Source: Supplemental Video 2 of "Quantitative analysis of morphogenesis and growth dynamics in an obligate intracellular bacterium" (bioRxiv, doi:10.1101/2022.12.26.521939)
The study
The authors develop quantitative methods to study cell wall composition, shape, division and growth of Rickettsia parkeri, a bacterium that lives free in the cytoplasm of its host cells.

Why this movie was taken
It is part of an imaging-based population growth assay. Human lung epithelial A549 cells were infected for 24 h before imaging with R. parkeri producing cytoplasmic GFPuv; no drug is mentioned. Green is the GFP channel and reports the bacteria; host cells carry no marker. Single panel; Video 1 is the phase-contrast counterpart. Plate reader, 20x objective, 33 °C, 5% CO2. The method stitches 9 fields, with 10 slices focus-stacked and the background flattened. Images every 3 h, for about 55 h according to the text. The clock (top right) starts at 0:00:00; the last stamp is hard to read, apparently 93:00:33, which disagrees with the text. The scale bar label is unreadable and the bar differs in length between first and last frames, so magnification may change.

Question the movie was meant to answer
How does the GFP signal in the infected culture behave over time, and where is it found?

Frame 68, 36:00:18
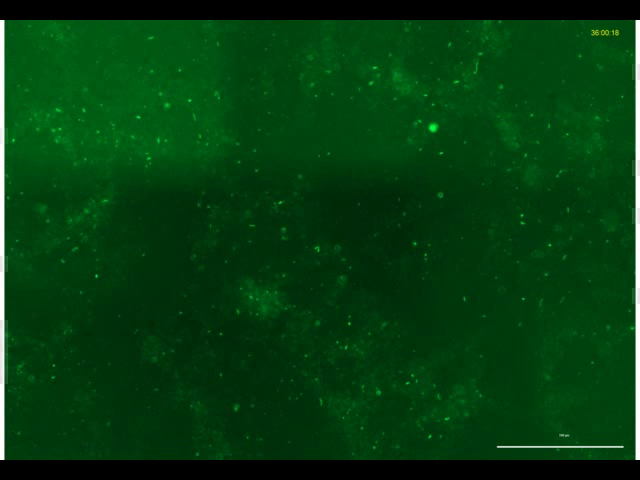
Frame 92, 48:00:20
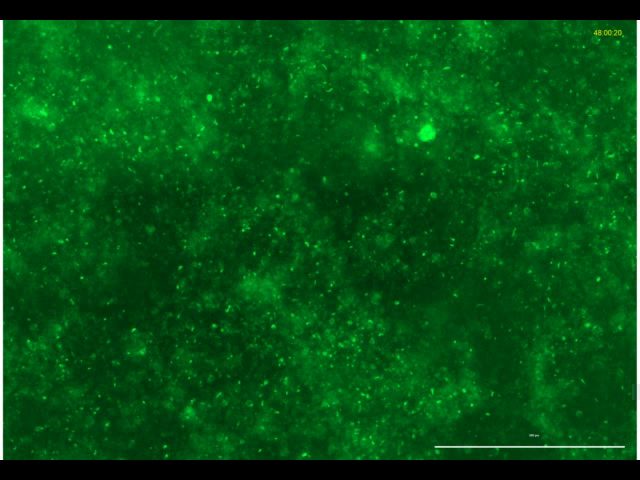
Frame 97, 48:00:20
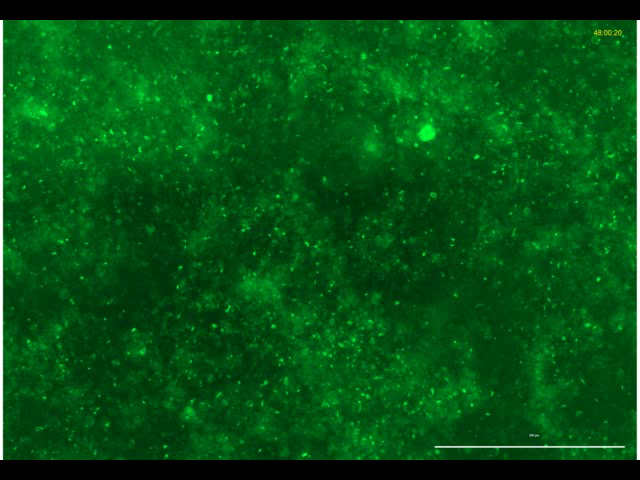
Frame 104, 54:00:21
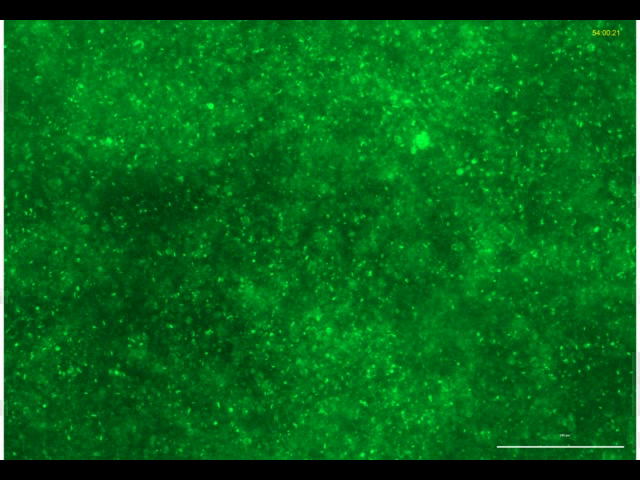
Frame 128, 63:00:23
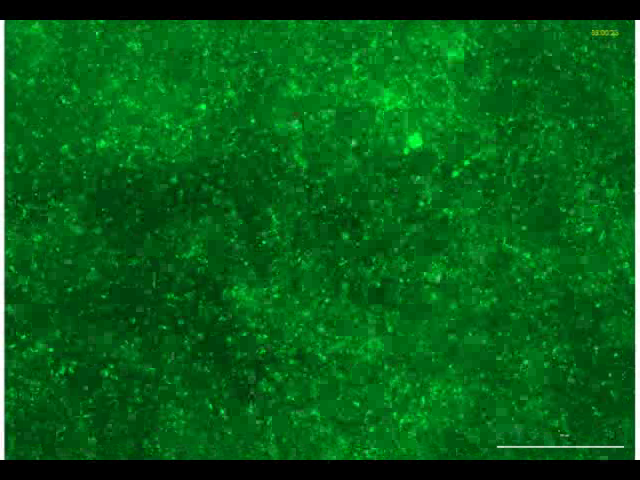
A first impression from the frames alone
The patch-and-gap pattern of infection dissolves largely within one 3 h step, 48 to 51 h. Through 48 h GFPuv haze forms branching arcs and patches around dark pockets. By 51 h much of the dark ground right of centre carries haze and foci and the arcs are hard to trace, yet total signal rises only by about half (notes). Filling looks faster than local doubling every 5 h would give, so redistribution is likely: infected A549 cells rounding, retracting or settling into gaps, a burst of bacterial spread, or released GFPuv. The companion phase-contrast movie shows host rounding at this time. The pattern of spread here may therefore reflect host collapse more than bacterial motility.

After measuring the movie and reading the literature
Green haze fills gaps between rounding infected cells
About 48 to 51 hours into filming, while infected host cells round up, dark gaps in two filmed cultures gain about as much green light as brighter ground, so the infection pattern fades gradually, but what carries that light is not known.

Rickettsia parkeri multiplies in host cytoplasm and spreads between neighbours, so infection appears as bright patches around dark ground. The first reader saw the gaps fill in one 3 h step and suspected host collapse over bacterial motility.

What could not be tested comes first. No raw slices, host marker or motility mutant exists here, so cause is untested. The weaker of my two phase overlays rests on stable position alone, because its match score is no better than wrong pairings. 

The filling is real in 2 of 2 GFP movies, but gradual. Total signal rises 1.58-fold from 48 to 51 h, as in the step before. Contrast falls smoothly, and dark ground outpaces bright ground from 45 h. The map still correlates 0.75 with the previous one, so the pattern is diluted, not dissolved. What stands out at 48-51 h is that gaps and patches gain similar absolute light, 13 to 18 grey levels in every class. 

Do cells move in? Phase shows rounding and piling at these hours. In 2 of 2 overlaid windows, ground that stayed bare brightened about as much as ground that gained cells: +23 against +25 in the main movie, +63 against +60 in Video 4. New cells are therefore not needed, though a weak positive link in Video 4 says they contribute. A diffuse glow fits best: light from thick or floating cells, or material from dying ones. 

Several results count against a clean story. Foci in dark blocks do rise steadily, so bacteria also increase there. Foci on ground that stayed bare went down in one movie and up in the other, and had jumped one step earlier. The flat profile with distance from cells also occurs at 42-45 h. Most seriously, the patterns of the two wells grow alike late, level correlation 0.38 at 51 h and 0.67 at 60 h, as a shared illumination or processing pattern would cause. I give that about 20%, the diffuse glow 55%.

So the reader is right that late filling exceeds local doubling and coincides with host rounding. Movement of cells as main cause is not supported, and neither host collapse nor motility is shown as the cause.

The paper prints the transition in its Vero figure without comment. All three GFPAa phase panels there look like the fields of Video 3, captioned A549. Video 2 shares stage shifts with its companion Video 4, so its host cell deserves checking with the authors. I did not match this movie itself to a Vero panel.

Raw z-slices or a medium change at 51 h would separate glow above the plate from signal on it.

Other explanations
1. Stitching, flattening, illumination or focus stacking, about 20%. For: both wells fill at the same step and gain most near the centre; level maps of the two wells correlate 0.30, 0.38, 0.51, 0.65, 0.67 at 48, 51, 54, 57, 60 h; smoothed gain maps correlate 0.60 at 45 h and 0.37 at 30 h, above their shift nulls (max 0.44, 0.27). Against: at 51 h 0.66 lies within the null (max 0.71); the gain has no sharp step at tile seams by eye. Raw slices were unavailable.

2. Cells settling or sliding into gaps, about 10% as main cause. For: loose cells appear in gaps in phase; weak positive link in Video 4. Against: ground without new cells brightens as much in 2 of 2 windows.

3. Bacterial spread into gaps, including motile spread, about 10%. For: foci in dark blocks rise 2.8->4.6 per 1000 px at 48-51 h; bare-ground foci jump at 45-48 h in main. Against: rise is gradual; the dim floor rises faster. 3 h sampling and about 1.5 um pixels (inferred) cannot show motility.

4. Local doubling alone, about 5%. For: field total fits a 4.5 h doubling. Against: the darkest fifth gains x2.0-2.25 per 3 h, faster than the paper's 4.5-5.5 h doubling; but baseline error inflates folds in the dimmest blocks.

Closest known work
Nearest: the source paper's Supp Fig 3A (opened), same kind of 48-54 h change, unmeasured. Nearest other paper opened: PMC11796396 (in part), R. parkeri cell-to-cell spread in live A549 cells and foci at 2 days with rickA and sca2 mutants; same organism and spread question, but single events over minutes, no late haze. PMC6282021 (in part): review of pathogen exit, actin protrusions for Rickettsia. Search abstracts only: PMC3203148 (rickettsial lytic plaques, host lysis), PMC4981112 (R. parkeri growth in Vero cells by PCR). What is left as new: the measured similar gain of gap and patch, and the apparent caption conflict.

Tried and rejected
Regression to the mean: classes fixed at 42 and 45 h, effect stays. Drift: 4 px or less. Saturation: none in main, present in Video 4. Shared illumination pattern between wells: NOT rejected. Wrong phase/GFP pairings give no stable place, but r as high as the main pair. Phase threshold 10-20: same outcome. Printed hours for the phase series in a check and the series in checks are 3 h too early; a check repeats the overlay with correct times and is the one used. Gain maps in a check use a check times and are correct.

